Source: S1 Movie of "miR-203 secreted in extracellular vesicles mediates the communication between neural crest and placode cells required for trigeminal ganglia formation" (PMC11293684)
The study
The trigeminal ganglion of the head forms from two cell types, neural crest cells and ectodermal placode cells. The authors use chick embryos and explants to ask how the two communicate as the ganglion assembles.

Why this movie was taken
To watch the two cell types live at higher resolution than in the embryo. Neural crest and placode cells were electroporated separately in ovo at about stage HH9, dissected, placed side by side on fibronectin and cultured overnight until migrating cells met. Neural crest carries pHluo-CD63-mScarlet, shown in yellow: a pH-sensitive GFP in the vesicle protein CD63, dark in acidic compartments and bright at neutral pH, such as outside the cell. Placode cells carry membrane RFP, shown in magenta. The paper does not explain the pale or white cells. Single panel, confocal, 37°C; 10 frames, printed clock 0 to 45 min (about 5 min apart if evenly spaced). No scale bar is visible in the frames supplied.

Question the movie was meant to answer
What do neural crest cells and their labelled material look like near placode cells, and how do the two cell types behave towards each other over time?

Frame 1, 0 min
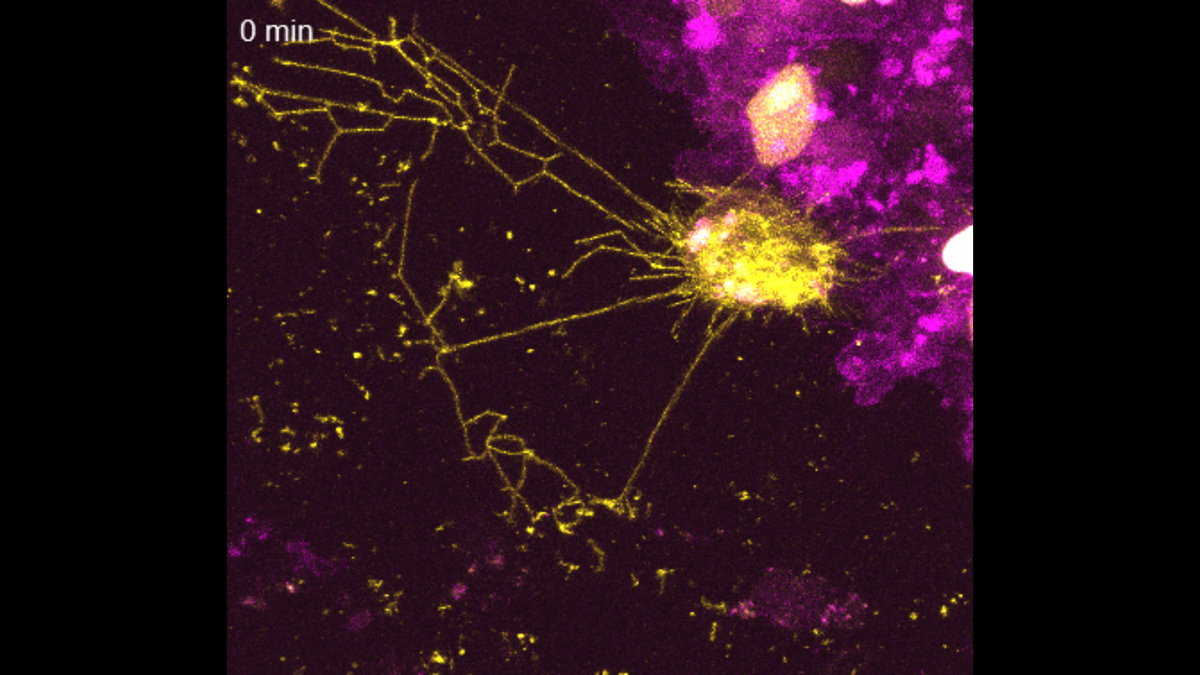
The trigeminal ganglion is built by two populations: migratory neural crest cells, and placode cells that leave the ectoderm and contribute many of its first neurons. The explant brings them together on fibronectin to ask how they communicate, by direct contact, thin processes or released vesicles. CD63 cycles between late endosomes, vesicles and the plasma membrane. Because pHluorin is quenched in acid, its signal favours CD63 on the cell surface, outside the cell or in compartments near neutral pH.

At the start, one neural crest cell already sits against the edge of the placode group, its rounded body strongly CD63-positive. Pale spots inside it carry red signal on top of bright pHluorin, so they are not simply quenched, acidic endosomes; they may be CD63-rich compartments that are only weakly acidic, or ingested placode membrane, and the overlap of red labels leaves this open. Short filopodia fringe the body, finer processes extend over the placode cells, and a faint strand already links it to the nearby pale cell. Away from them, long, taut fibres kink and branch where they seem pinned to the substrate. They resemble the branching retraction fibres that chick neural crest cells leave in culture [PMC9270958], so the cell has probably crawled toward the placode, although exploratory filopodia could look similar in a single frame. CD63-positive puncta and fragments lie on the open fibronectin, probably shed vesicles and broken fibres from this or earlier cells.

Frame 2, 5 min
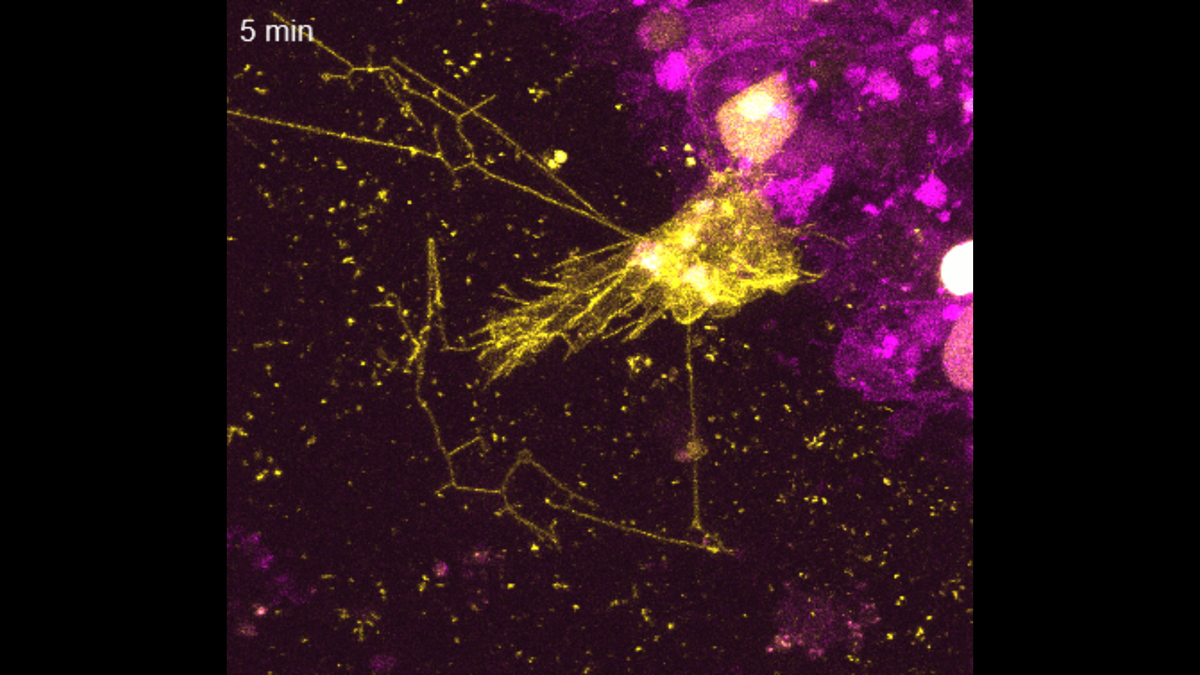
The neural crest cell has changed from rounded to spread and polarised. It sends a broad, ribbed protrusion away from the placode group, probably actin-driven, while its body keeps contact with the placode edge and also spreads up to the pale cell. The protrusion follows the path of an earlier taut fibre almost to its branch point, so that fibre probably guided it. This qualifies my earlier reading: the fibres may be retraction fibres, but the cell can also re-extend along them.

On the placode side, the longest process over the cells now looks shorter. Contact inhibition, known for neural crest in other systems, could favour outward protrusion, but the continued contact argues against simple repulsion.

The fibre network is also remodelling: several upper branches are gone, and the lower fibre now runs to a different anchor with a bead along it. Puncta are more widespread on the fibronectin, fitting fibre breakage or vesicle release, although a focus shift could contribute.

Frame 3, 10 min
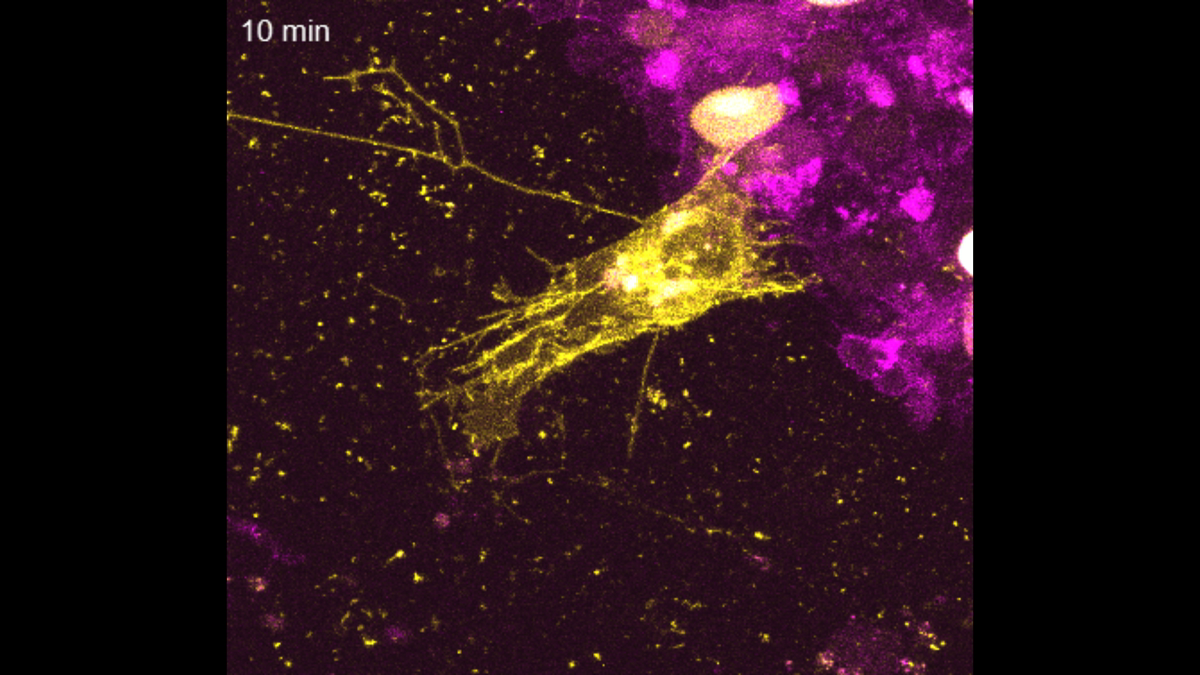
The neural crest cell keeps elongating away from the placode group while its rear stays attached. Its front has advanced roughly a nucleus-width, and a thin, smooth sheet, probably a lamellipodium, now spreads beyond the ribbed protrusion. The body has flattened enough to reveal a CD63-poor oval, most likely the nucleus. Bright spots cluster beside it, where late endosomes would be expected, but their strong pHluorin signal means they cannot all be fully acidic. Several short filopodia still reach over the placode edge, so outward spreading has not ended contact.

The pale cell is now oval and lies at the end of a thin, tapering strand from the neural crest cell, thicker than the faint one seen at the start. Either cell could own it; it may be a contact drawn out under tension, but transfer is not shown.

The taut fibre below the body has lost its far anchor and shortened. The lower network has faded into a dotted line, supporting breakage as one source of puncta, although focus may add to the fading. The branches ahead of the protrusion are gone or faint where the cell advanced, perhaps reabsorbed.

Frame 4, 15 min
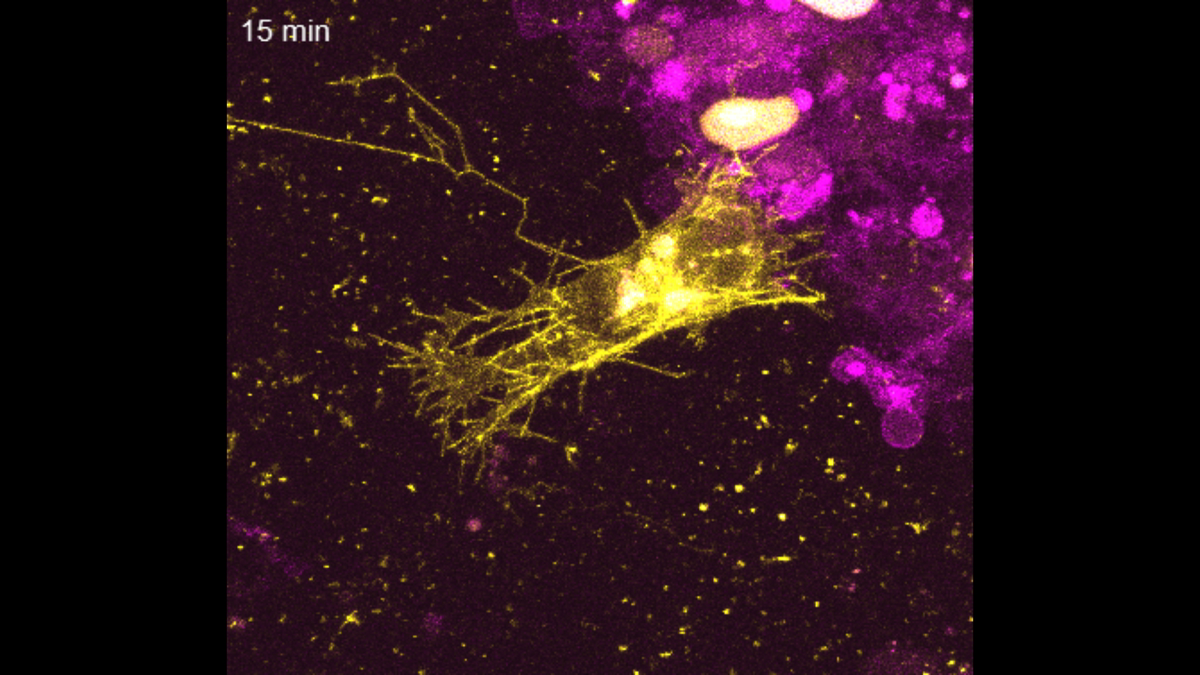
The neural crest cell switches from pushing out a smooth sheet to probing with many filopodia, while still bridging to the placode cells. Its front barely gains ground but broadens into a ribbed fan edged with spikes. The sheet has probably retracted or been reorganised into actin-bundled filopodia. At the placode edge, filopodia persist, and some reach slightly further, which again argues against simple repulsion.

Toward the pale cell, the single strand has given way to a tuft of short processes converging on a small placode-labelled particle. That particle was already beside the strand, so this shows contact, not uptake.

The long upper fibre now meets the cell nearer its front and has bent sharply. The first bend lies where the fibre network branched at 0 min, so an old attachment to the fibronectin has probably caught the fibre as the spreading cell dragged its base sideways.

Bright spots have gathered between two CD63-poor zones, making the earlier nuclear assignment less certain; a second, overlapping cell is possible. Separately, a placode cell at the margin bulges into a hollow sphere, probably a membrane bleb.

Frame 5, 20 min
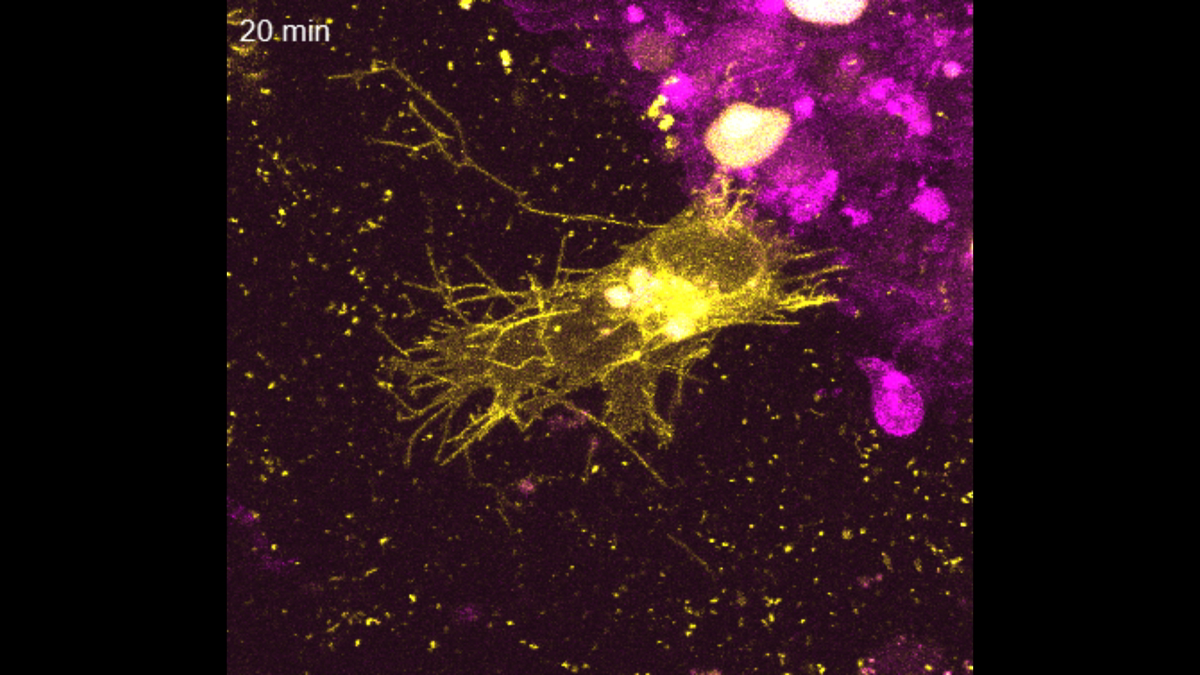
The neural crest cell is now spreading in several directions rather than elongating along one axis. Its outward front gains little ground, but a new ribbed lobe pushes from its flank onto open fibronectin with a long, thin process beside it, so protrusive activity is no longer confined to one leading edge. On the placode side, the thick edge bundle has splayed into a brush of filopodia whose tips reach about as far as before or slightly further; contact is being renewed.

The oval on the placode side of the bright cluster now has a clear rim and is probably the nucleus. The CD63-poor zone on the other side is only about as bright as the thin flank sheet, so it is more likely flat cytoplasm than a second nucleus, although a second cell is not excluded.

The upper fibre has lost its long straight branch, and its sharp bend near the cell has relaxed, probably because one of its anchors gave way under tension.

The placode cell's hollow bulge is gone, leaving a compact teardrop that hangs from the margin by a narrow tail. This fits a retracting bleb in a cell that is drawing itself in. CD63-positive clumps appear at the placode edge, but their source and release were not seen.

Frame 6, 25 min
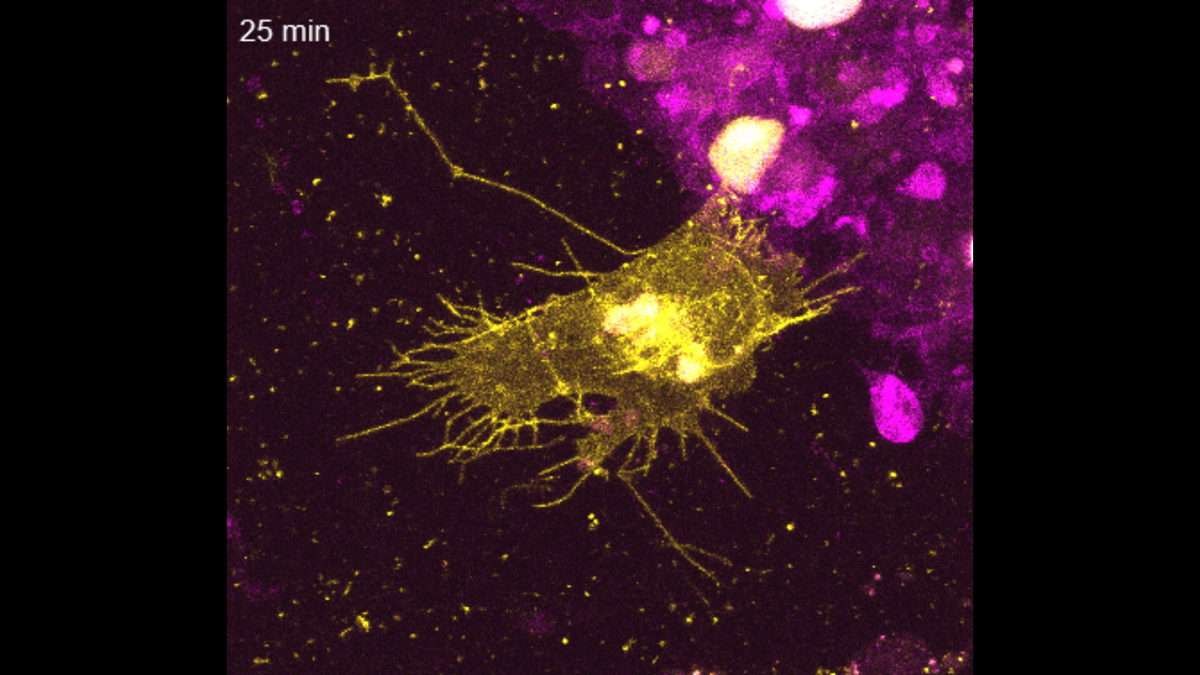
The neural crest cell body begins to slide along the placode edge toward its flank lobe. The nucleus has shifted by roughly half its length away from the pale cell, the margin on that side has drawn back, and the flank has gained sheet. The outward front stays where it was and fills in: much of the ribbed fan becomes a near-continuous sheet fringed by spikes, probably because membrane has advanced between actin-bundled filopodia.

At the placode edge, a serrated sheet fills gaps between filopodia whose tips reach slightly further over the placode cells. The area of contact hardly changes, so this is remodelling; it gives no sign of a sudden collapse of protrusions there. The pale cell has shifted slightly toward the neural crest cell and tapers into its broadened contact, as if pulled, although it could be moving itself.

The upper fibre has lost its side branches and straightened between anchors, suggesting renewed tension. Below, a longer process follows the line of an earlier isolated segment, perhaps by re-extending along it.

The flank lobe now overlaps faint placode-labelled patches, but uptake is not shown. The placode-edge clumps have gone, as loose material carried through the focal plane would.

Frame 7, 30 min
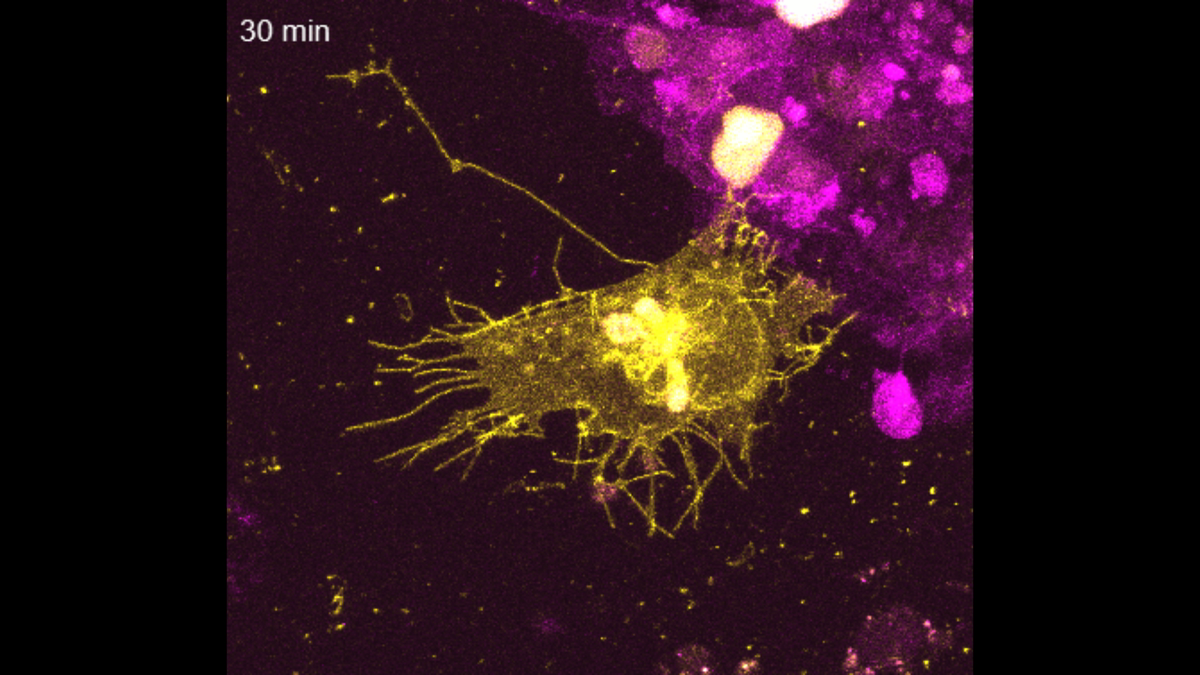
The neural crest cell redistributes its membrane and carries its body further sideways. The nucleus moves by about another half-length away from the pale cell and toward the flank, the margin behind it is pulled in, and new sheet spreads ahead of it along the open side of the placode edge. The overall footprint stays nearly constant, so gain and loss roughly balance. At the outward front, the web between the spikes has pulled back a little while most tips hold their former reach, leaving longer bare filopodia. The outer part of the flank lobe has likewise broken up into long, curved, crossing processes, probably through actomyosin contraction or loss of branched actin.

At the placode edge, the serrated sheet has narrowed to a ragged lobe beside a branched, looped bundle, yet tips still overlap the placode cells. The contact beside the pale cell has also thinned to a strand, with a fine process running along neighbouring placode cells. Contact is shrinking only slightly; a weak move away from the placode group and ordinary remodelling would look alike at this stage.

A placode-labelled patch now lies among the flank processes, farther out and outside the sheet, which fits loose debris better than uptake. Puncta are sparser, probably because the focal plane sits above the fibronectin.

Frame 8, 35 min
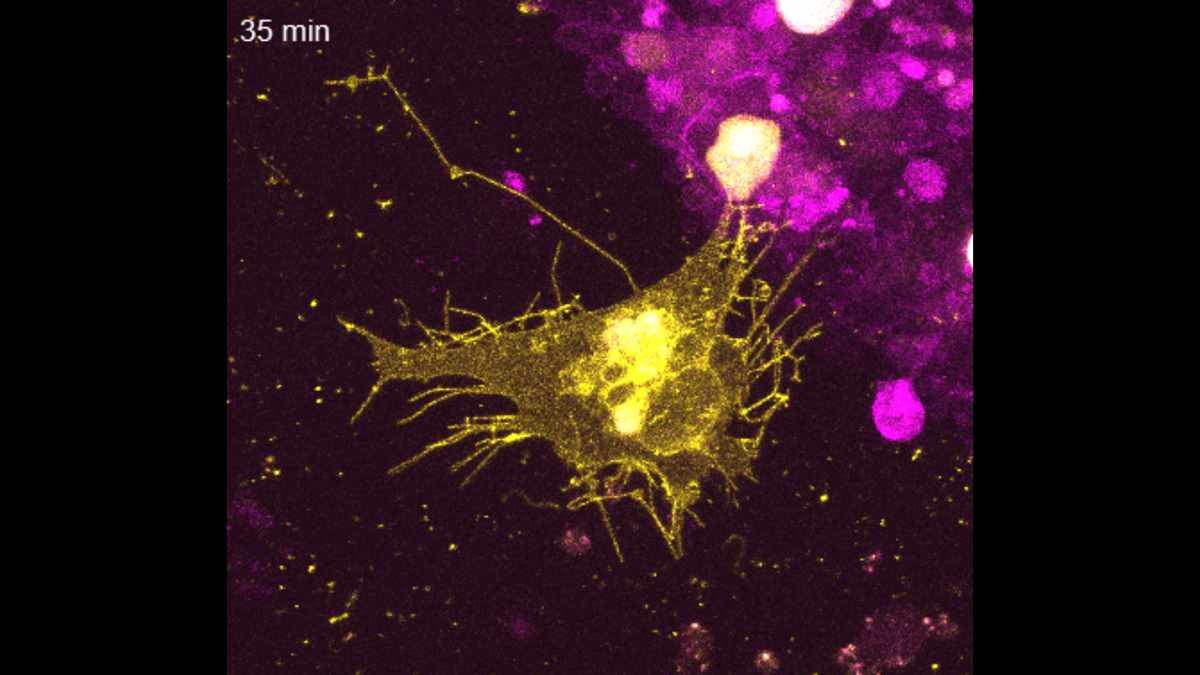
The neural crest cell pulls its placode-facing side in while it reaches outward. Sheet at the placode edge roughly halves, the ragged lobe is gone, and the nucleus has moved about another half-length away from the pale cell, so over the past 15 min it has travelled more than its own length. At the opposite end, one narrow arm pushes well beyond the fan edge to a forked, spiked tip, while the fan's flanks pull in and leave fine, partly anchored processes behind. In Xenopus neural crest, protrusion away from a contact precedes its disassembly during contact inhibition [PMC4552721]; the order here is compatible with that, but one cell cannot show that placode contact is the cause.

The contact itself survives. Where the sheet withdrew, many separate filopodia fan out, one long process crossing onto the placode cells. The connection toward the pale cell has become a tapered arm with smooth, concave edges, and that cell draws to a point there, consistent with tension.

The bright cluster moves much less than the nucleus, which seems to swing around it. Small CD63-lined vacuoles sit nearby. Placode-labelled particles newly appear beside the upper fibre, perhaps drifting debris; transfer is not shown.

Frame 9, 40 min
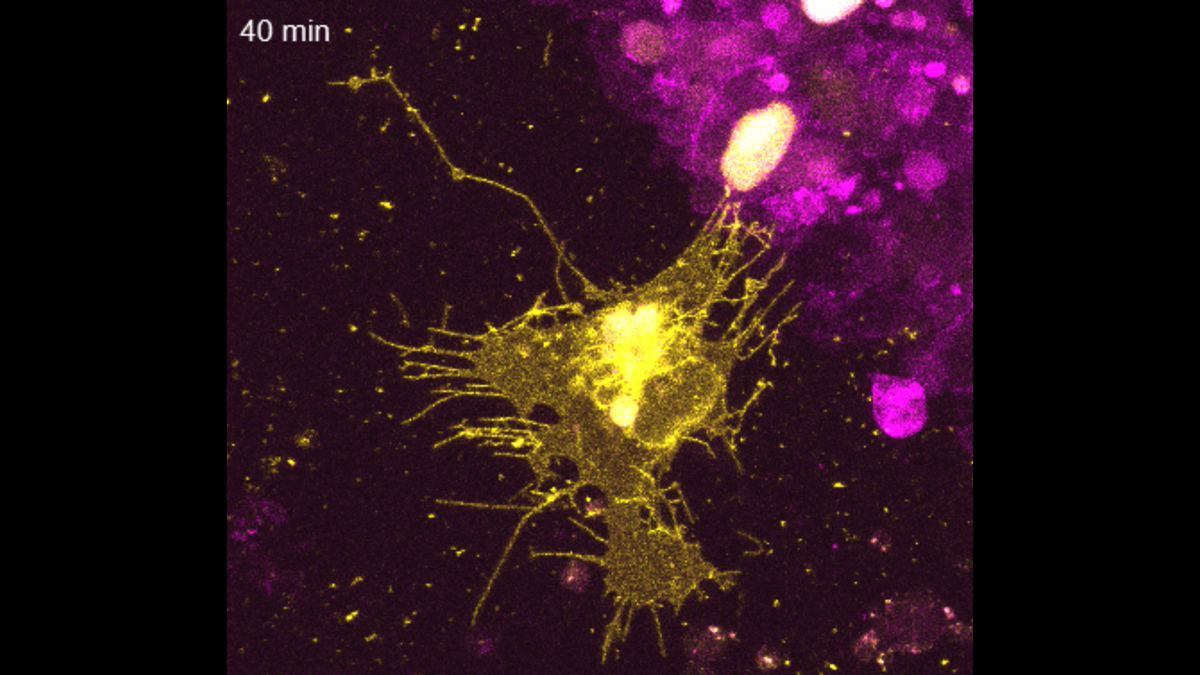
The neural crest cell now puts its main protrusion into the flank, which sends out a broad sheet more than a nucleus-length beyond its former edge, while the outward arm draws back to a blunt edge with trailing filopodia. The sheet covers ground held by the earlier flank processes, which probably guided it, with Rac-driven branched actin filling in between them and leaving gaps. One gap surrounds a placode-labelled patch, but engulfment is not shown. The nucleus and endosome-like cluster barely move, so body movement has paused while the cell changes polarity.

Contact with placode cells weakens further: sheet there shrinks again and filopodia beside the nucleus shorten. The pale cell elongates along its thinned, multi-stranded connection, as if stretched, while its centre shifts slightly away from the neural crest cell. Local inhibition at the contact is possible, but the simultaneous outward retraction fits competition between protrusions too.

The upper fibre bends to join the cell farther forward, probably by fusing or zipping with a side process. Its new bend returns to the same point as the one at 15 min, so that attachment to the fibronectin has lasted. The placode-labelled particles beside the fibre have gone, supporting loose debris.

